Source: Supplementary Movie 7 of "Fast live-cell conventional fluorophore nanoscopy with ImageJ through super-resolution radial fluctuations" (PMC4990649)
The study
The authors present SRRF, an image analysis method that computes a super-resolution image from a short series of ordinary microscope frames, and test it on simulated data, fixed cells and living cells.

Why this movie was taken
It is one of three movies comparing actin cortex dynamics in Jurkat T cells (a human T cell line) on coverslips coated with different antibodies: anti-CD28, anti-CD3, or both. This one is the anti-CD3 coating, used to stimulate formation of an immunological synapse against the glass. The living cell expresses LifeAct-GFP, which labels actin (shown in grey; brighter means more signal). Left panel: TIRF, which images close to the coverslip, each frame an average of 100 raw frames. Right panel: SRRF rendering of the same 100 frames. Raw images were taken at 100 per second, giving one movie frame per second; the printed clock runs from 0 to 50 s. Brightness was normalised for display. Scale bar 5 µm.

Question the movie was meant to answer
How does the actin cortex behave over time in a T cell on anti-CD3, does any movement have a preferred direction, and how do the two panels compare in showing it?

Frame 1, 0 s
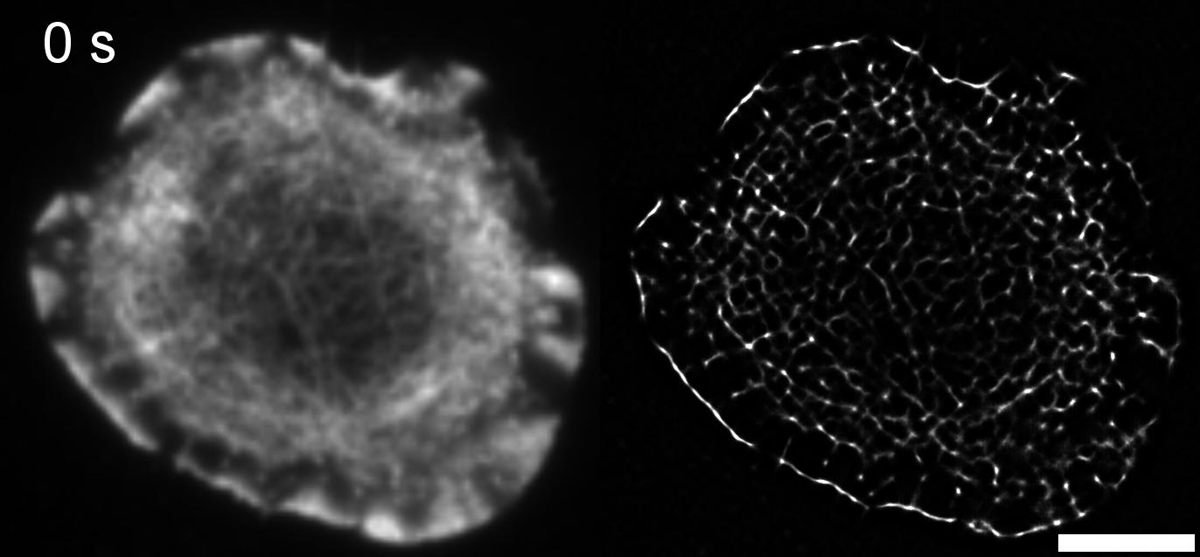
This Jurkat cell has flattened onto anti-CD3 about 20 µm wide and organised its cortical actin much like a mature immunological synapse. Anti-CD3 engages the T cell receptor complex. In other work, Lck and ZAP-70 signalling then activates Rac and WAVE, so Arp2/3 builds branched actin at the rim; formins and myosin II form contractile arcs further in, and the network flows toward the centre, carrying receptor microclusters with it. This movie asks whether the cortex here moves with such a direction.

LifeAct reports F-actin near the glass. The rim carries separate bright patches, probably lamellipodial sheets, with dim gaps behind them where the membrane may be lifted or actin sparse. Inside lies a broad, dense actin ring, with arc-like strands running parallel to the lower edge, then an actin-poor centre that still holds a fine crisscross mesh. The uneven rim suggests that protrusion is local, not uniform, but one frame cannot show whether any patch is advancing or retracting.

SRRF resolves the rim into a thin line and the ring into short linked strands, while TIRF better preserves the relative actin density. Crowded filaments may be rendered as an artificially broken mesh, so individual links deserve caution.

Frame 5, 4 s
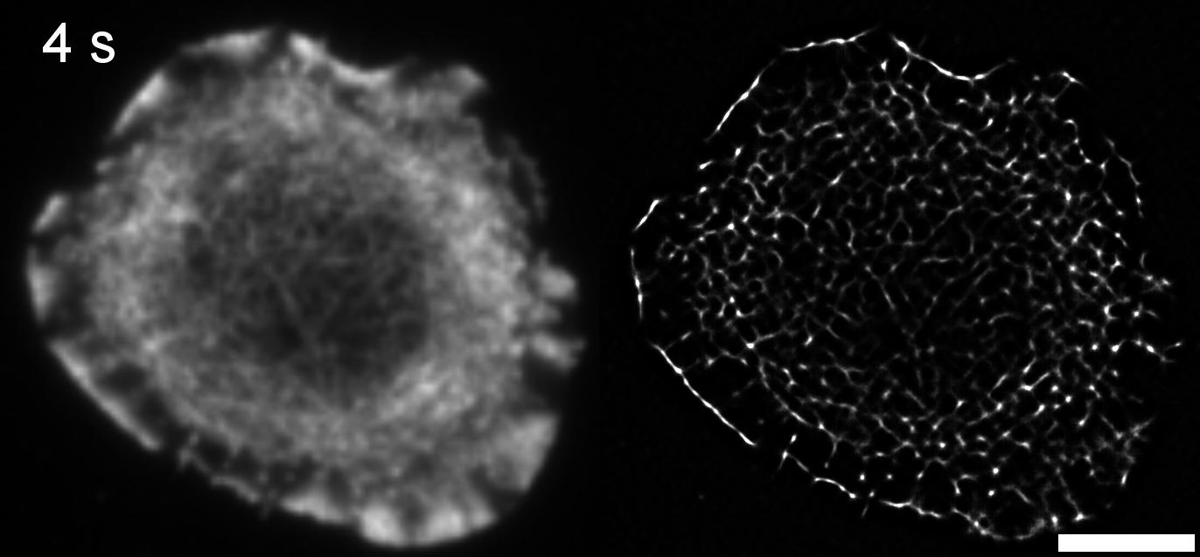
The cell is remodelling its rim piece by piece while the ring keeps its outline, which supports the earlier view that protrusion is local. On the right flank, a lamellipodial sheet loses F-actin near the glass: its brightest patch dims and shrinks, and the thin edge linking it to the patch below disappears within about 2 s, leaving short radial spikes, while the contact edge draws back by roughly 0.5 µm. SRRF shows this clearly as a closed loop breaking into spurs. Probably Arp2/3-driven assembly faltered there while cofilin-type disassembly continued, leaving bundled filaments behind, but membrane lifting out of the TIRF field would look similar.

Elsewhere, a thin stretch of the lower-left edge beside an existing gap dims and frays, while the faint arc on the upper right gains signal, so loss and gain occur together.

Behind this patchy rim the actin network is already moving. The fine texture of the outer ring shifts inward at about 1.2 µm/min in both panels, whereas the central mesh rearranges without net radial drift. That is under 0.1 µm in this interval, too little to see by eye, but it fits centripetal flow under a rim that reorganises separately.

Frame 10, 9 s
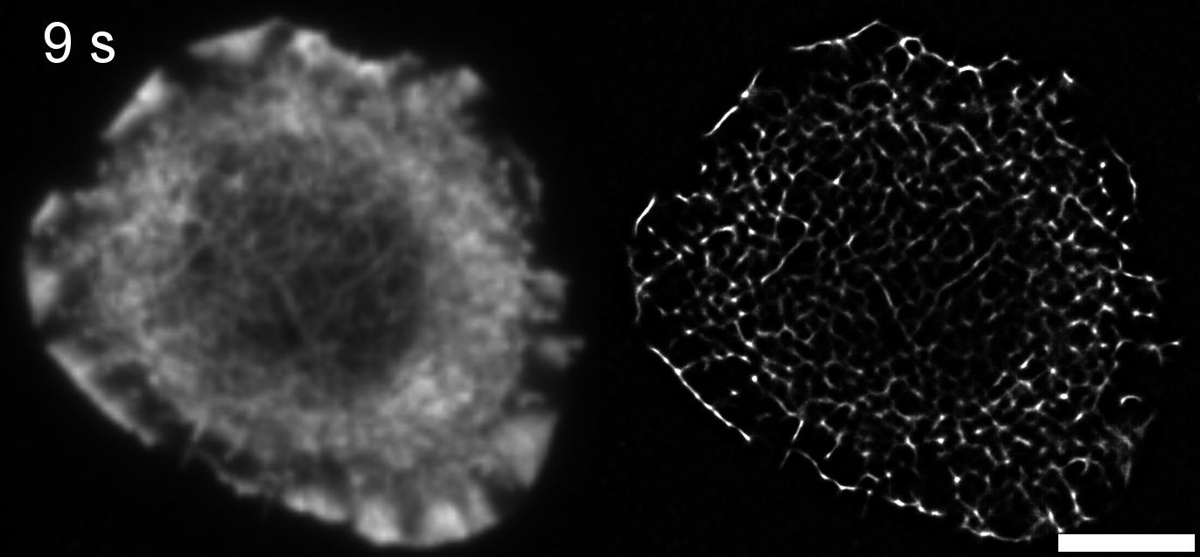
The cell keeps adding actin at some stretches of its rim while others fail, over a network that is flowing inward. At the top, where the outline was indented, the edge advances by about 0.35 µm. Along the upper left and lower left, thin lines of F-actin thicken on their inner side into wedge-shaped sheets behind a nearly fixed edge. This would fit Arp2/3 assembly at the membrane balanced by rearward flow, though membrane settling onto the glass could look the same. By contrast, the frayed stretch just beyond the lower-left band withdraws by about 0.5 µm, leaving a fine spike, probably a bundled filopodium, and the right-flank patch keeps dimming and pulls back slightly.

In the centre, a few long strands persist for seconds, and a second one becomes clear from about 7 s to form a V. They are probably bundles rather than single filaments; SRRF traces them as continuous lines.

The ring's right arm dims and loses definition, and its inner boundary there creeps toward the centre by a few tenths of a micrometre. Ring texture moves inward at about 1.2 µm/min in its outer part and more slowly further in, so centripetal movement is not confined to the rim.

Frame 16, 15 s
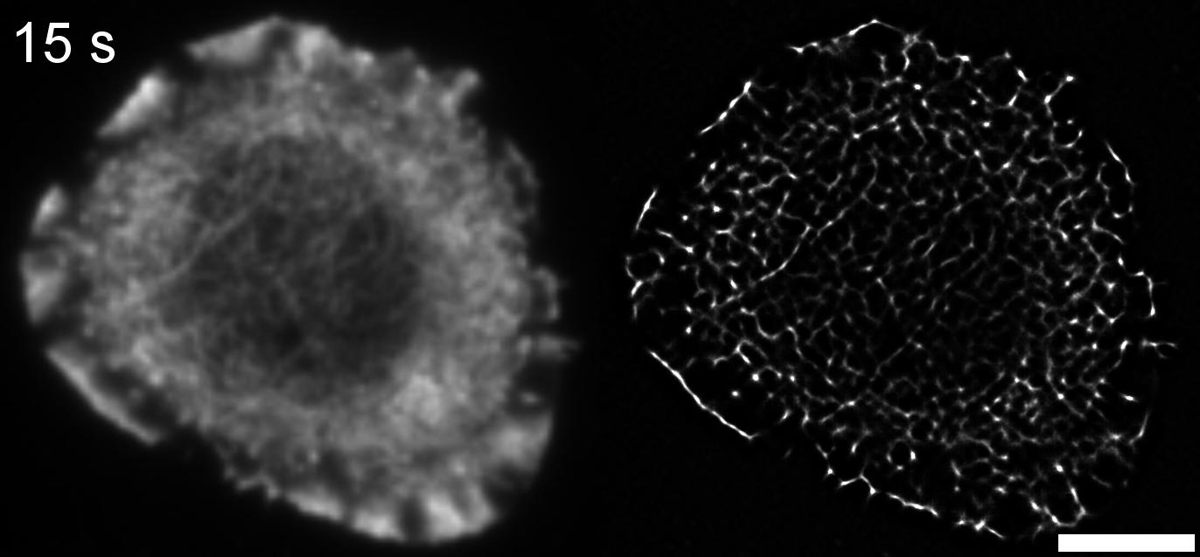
The cell is replacing long actin bundles in its centre within seconds. A short curved strand at the left inner margin of the ring becomes, by 13 to 14 s, part of a nearly straight line 6 to 7 µm long that crosses into the actin-poor centre. A second segment brightens separately further in at about 11 to 12 s, and the gap between the two then fills, so no single tip is seen growing along the whole line. Two bundles joining, formin-driven assembly within the gap, or a pre-existing bundle settling into the TIRF field could each explain this. Meanwhile the earlier V fades. TIRF shows the line as continuous, whereas SRRF breaks parts of it into segments.

The rim keeps turning over locally. The frayed lower-left edge and its spike disappear, and the contact there withdraws by a further 0.6 µm, the largest retraction in this interval, while the top edge continues to advance. The upper-left sheet widens inward behind a nearly fixed edge, the right-flank patch hollows into a loop and the lower-right sheet dims.

The outer ring still flows inward at about 0.9 to 1.3 µm/min, slowing toward the centre. The inner boundary as a whole does not close in, so flow into the ring is probably balanced by disassembly there.

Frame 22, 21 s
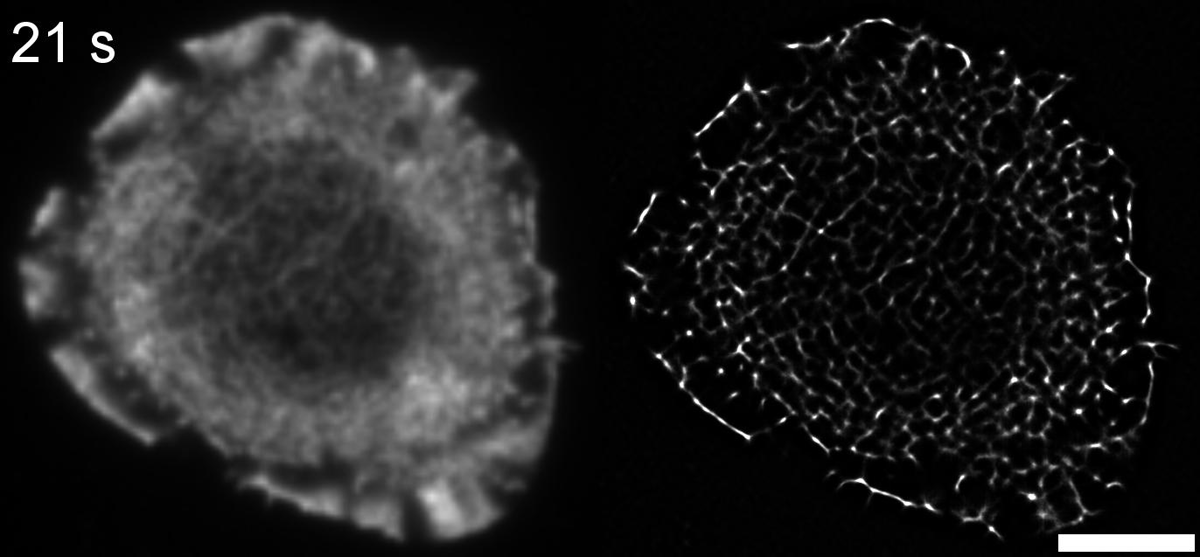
The cell is rebuilding its right flank, closing the rim that broke up earlier. Fragmented arcs and loops there become a nearly continuous thin F-actin edge by 19 to 21 s, about 1 µm inside the original outline, and an edge line also spans the gap below the remaining spike. Arp2/3 assembly has probably restarted at the membrane, although renewed membrane contact with the glass would look the same.

At the lower right, the compact lamellipodial patch spreads inward into a band roughly parallel to the ring, while the cleft between them deepens. Actin features in this sector slide steadily away from the edge, so branched actin flowing rearward and being gathered into an arc is the likeliest account; local disassembly in the cleft could also help to shape the band. A similar gap opens behind the lower edge, and further left the torn stretch has stopped withdrawing.

Around the whole ring the network keeps moving inward, at about 1 µm/min in its outer part and under half that near its inner margin. In the centre, the left bundle shortens and dims, while another long strand becomes clear around 18 to 20 s, then weakens. TIRF shows the band and cleft better; SRRF shows the rebuilt edge better.

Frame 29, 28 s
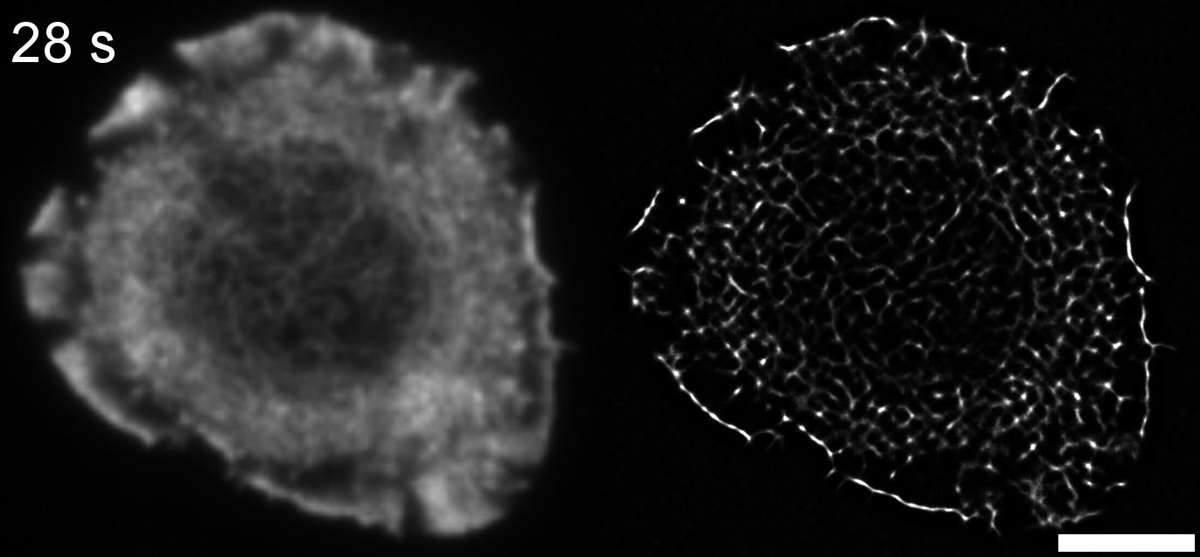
The cell joins its lower-right actin band to the ring, and the actin there is travelling inward as it does so. The cleft separating them fills with F-actin, mostly between 22 and 26 s, until band and ring run together. Since about 15 s, features in this sector have moved inward at roughly 3 µm/min near the rim and 2 µm/min deeper in, faster than around most of the ring, so rearward flow is probably feeding lamellipodial actin into the ring. New assembly in the cleft or membrane settling may contribute.

On the right flank, the repaired rim strengthens into a bright, almost unbroken edge, seen most clearly by SRRF, while its spike fades. The torn lower-left margin begins to heal: a new bright edge segment forms from about 24 s along the withdrawn contour. The top advances by about 0.3 µm while the network behind it moves the other way, the usual arrangement of protrusion with retrograde flow. The upper-left sheet becomes more compact as its outer line fragments, so the rim is still regulated locally.

In the centre, two nearly parallel strands persist for several seconds around 24 to 27 s. Fine arcs following the ring's right inner margin are probably actomyosin arcs; that margin itself barely moves.

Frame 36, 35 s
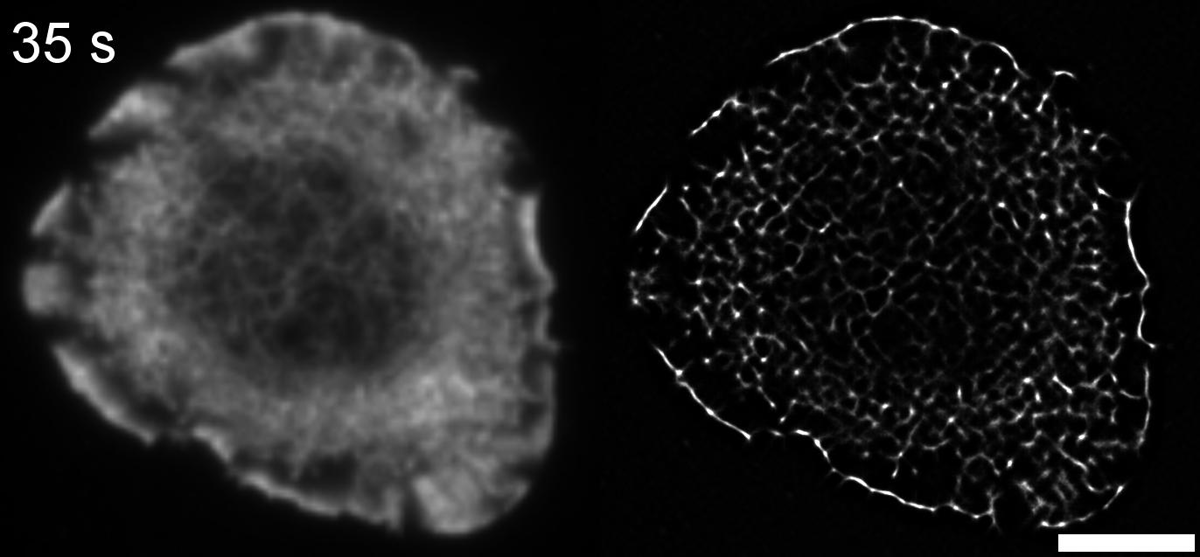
The cell now rebuilds its top edge, much as it repaired the right flank. Separate patches give way to a smooth, nearly continuous F-actin rim, mostly after 30 s, while dim pockets crossed by radial struts open behind it. Arp2/3 assembly probably spread along the membrane as older sheet actin was disassembled or carried inward. Membrane tension could help smooth the contour, and lifting of the membrane behind the edge could also produce the pockets. SRRF shows the joined edge best, TIRF the pockets.

The upper-left sheet dims and spreads inward while its outer line becomes more continuous, compatible with rearward flow. At the lower left, the new edge segment brightens and a fine line begins to bridge the old tear. At the lower right, a thin outer edge encloses a small dim pocket near the sheet's corner. Repair is not global, because a gap deepens just above the strong right-flank edge.

The ring's network still flows inward at about 1 µm/min, slowing to a near standstill in the centre, where the long diagonal strands give way to a branching mesh. Only the lower-right part of the inner margin creeps inward, by a few tenths of a micrometre. The ring therefore behaves as a steady structure that actin passes through rather than one that closes.

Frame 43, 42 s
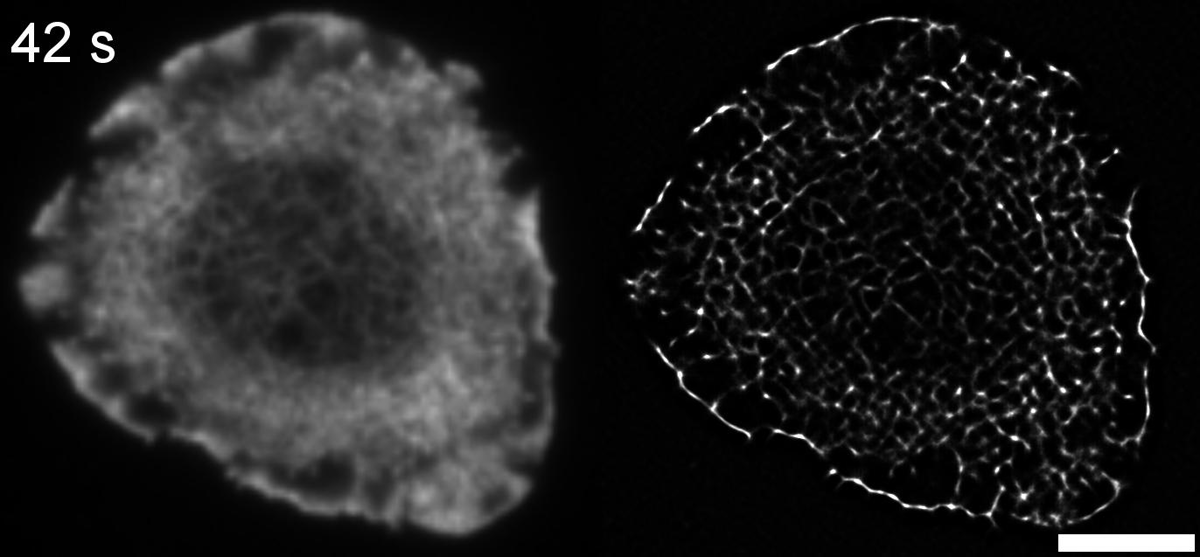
The cell is thinning F-actin behind part of its rim while closing gaps elsewhere. Along the lower left, the lamellipodial band breaks into dim pockets crossed by struts, leaving a thin outer line nearly in place; just beyond it, the rebuilt edge reaches almost to the band, so the earlier tear is nearly closed. The upper-left wedge also shrinks and dims. At the lower right, the slit beside the broad sheet fills while the enclosed corner pocket grows into a distinct hole, and the right-flank edge broadens inward toward the ring. The right end of the joined top rim fades from about 38 s. Assembly and rearward flow probably fill some places while disassembly outpaces them in others, although the membrane rising or settling could mimic either.

In the centre, the branching mesh becomes a clearer polygonal network around actin-poor holes, one growing more distinct near the lower margin. From about 40 s, SRRF shows a long strand along the ring's upper-left inner margin, probably an actomyosin arc; TIRF shows the change in actin density better.

The outer ring keeps flowing inward at about 0.9 to 1 µm/min. Its margin sharpens and edges in slightly along the lower side only, so there is directed flow and turnover without overall contraction.

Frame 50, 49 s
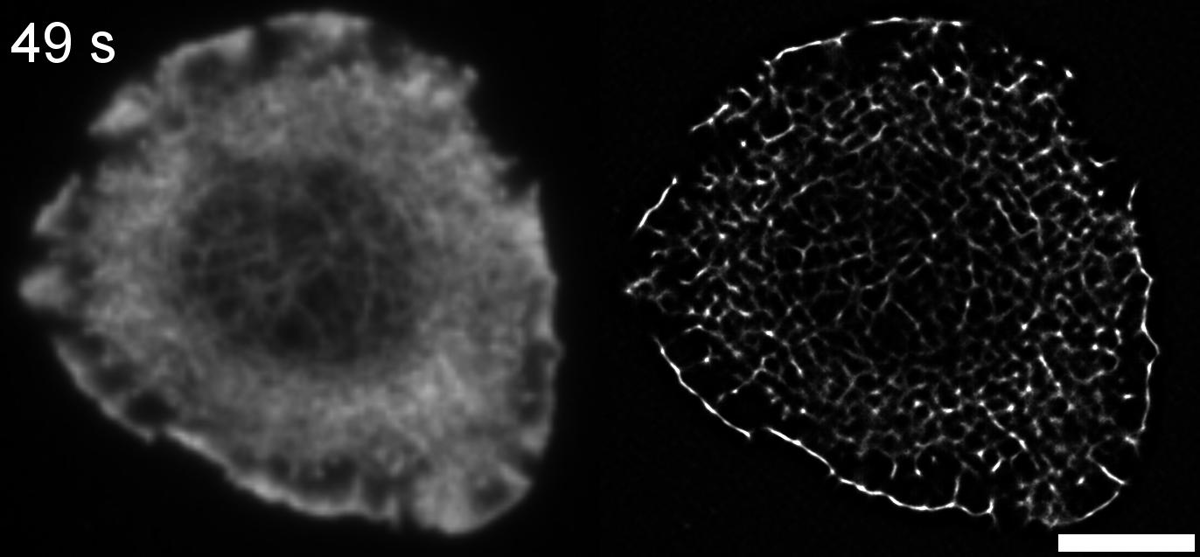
The cell is still trading F-actin between neighbouring stretches of its rim. In the lower-right sheet, the hole near the corner enlarges and darkens, leaving a thin outer edge that SRRF draws as a polygonal frame. Local disassembly or inward transport probably outpaced assembly there, unless the membrane lifted. A straight, roughly radial strand sharpens between this sheet and the ring from about 45 to 48 s, perhaps a bundle left as branched actin thinned. The upper-left edge instead thickens inward into a compact wedge, and the top rim breaks on its left side at about 48 s, after its right end had already faded, so that repair was temporary.

In the centre, a long curved strand near the right inner margin persists from about 46 s, probably an actomyosin arc or a formin-built bundle.

The network still streams inward, at about 1.2 µm/min some 2 to 3 µm behind the edge and falling steadily toward a nearly stationary centre. The profile has held since the start, and other Jurkat cells on anti-CD3 also flow fastest at the periphery and slow until the actin-poor centre (PMC5778112). Flow this steady without an obviously shrinking ring implies that filaments are dismantled as they approach the inner margin. TIRF shows the sheets and pockets best, SRRF the edges and strands, and both carry the flow.

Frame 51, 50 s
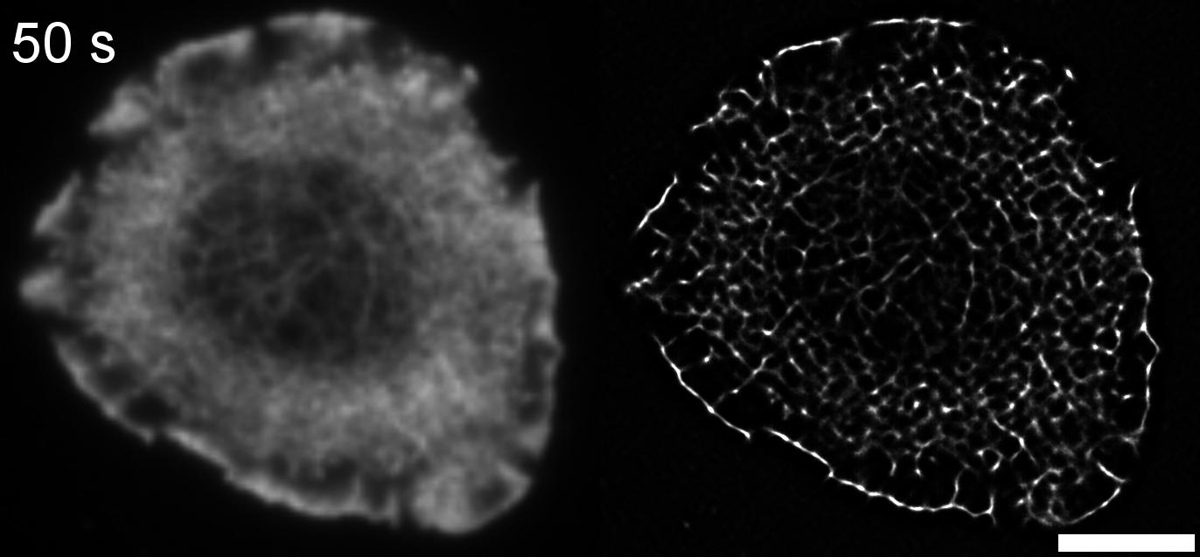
The cell barely changes its overall actin architecture in this last second: the rim contour, the lower-right hole and the ring's inner margin all stay in place. This is expected even with continuing flow, because actin moving at about 1 µm/min covers only some 0.02 µm in a second.

The finer actin keeps changing. The curved strand in the right half of the actin-poor centre becomes sharper and more continuous, and SRRF now traces it as one long line beside a short diagonal pair. A formin-built bundle gaining filaments could do this, as could a bundle settling closer to the glass. Some SRRF links in the dense ring differ from one second earlier while TIRF density there hardly changes, so part of that rewiring may be reconstruction variability rather than filament turnover; most of the pattern nevertheless carries over from second to second, enough to reveal the slow drift.

The main result is two behaviours at once: rim sheets and central strands are made and lost locally over seconds to tens of seconds, while the ring's network has moved toward the centre throughout. On anti-CD3 this cortex therefore has a preferred direction, inward, although the overall layout stays nearly constant.

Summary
The T cell on anti-CD3 keeps a synapse-like actin architecture throughout: a lamellipodial rim, a dense ring and an actin-poor centre with a fine mesh. Beneath that stable layout, F-actin flows inward and is continually replaced. From other T cells, receptor signalling is expected to drive Arp2/3 assembly at the rim and actomyosin arcs further in; neither was labelled here.

The rim works in separate segments. The right-flank lobe breaks into spurs by 4 to 9 s, draws back about 1 µm, and is replaced by a smoother edge from about 19 to 28 s. The lower-left edge tears and withdraws about 1.4 µm by 15 s, then rebuilds from 24 s and is nearly closed by 42 s. The indented top edge advances about 1.8 µm over the movie; its rim joins by 35 s and separates again between 38 and 49 s. The lower-right band merges with the ring at 22 to 26 s, and a pocket enclosed in the sheet there by 35 s grows into a hole by 42 s.

In the centre, long strands appear and fade within seconds, and the mesh forms clearer polygons by 42 s. The ring's inner margin creeps inward on the right and lower sides, by roughly half a micrometre or more, but not on the left, so the ring as a whole does not close.

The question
The movie answers this for one cell. The cortex has a preferred direction, inward, for the whole 50 s. Actin moves at about 1.2 µm/min (20 nm/s) 2 to 3 µm behind the edge, about 0.7 µm/min in the inner ring and close to zero in the centre, fastest at the right and lower right (2 to 3 µm/min in the lower-right rim sector from 15 to 28 s). Local turnover of the rim and of central strands is superimposed on this flow. The shape of the profile matches other Jurkat cells on anti-CD3, but those reached 85 to 95 nm/s in the lamellipodium (PMC5778112), so this cell is slower. In the companion movies, the anti-CD28 cell shows almost no net radial flow, while the anti-CD3 plus anti-CD28 cell flows inward at a similar speed, around 1 µm/min. Membrane settling could mimic single rim events, but not a slow drift of texture toward the centre from nearly all sides.

The flow is hard to see frame by frame because features move under 0.1 µm in a few seconds. Both panels carry it and agree on speed in the ring; SRRF gives sharper tracks near the rim, although its links change more from second to second. TIRF better shows sheets, pockets and relative actin density; SRRF better shows thin edges, spurs and central strands (28, 42 and 50 s).

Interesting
First, actin flows into a ring that does not close. Filaments are probably dismantled near the inner margin, as the flow dies out there. I am confident of the flow and less so of the sink. Photobleached or speckle-labelled actin, with cofilin or myosin II perturbed, would test where filaments are lost.

Second, neighbouring rim segments gain and lose F-actin independently, and torn stretches rebuild. Signalling or adhesion may be controlled locally. The changes are clear, the cause is not. Imaging LifeAct with a WAVE marker and a membrane dye would separate actin loss from membrane lifting, and Arp2/3 inhibition with CK-666 would test the assembly mechanism.

Third, long strands cross the actin-poor centre, including one 6 to 7 µm long that formed at 11 to 14 s as two segments joined. They may be formin-built bundles. I am confident they exist because TIRF shows them too, but unsure whether they assemble, join or settle into the TIRF field. Faster imaging, formin inhibition and a volumetric view would help. The more polygonal late mesh (42 and 50 s) is a weaker observation from one cell, and display normalisation may affect contrast.

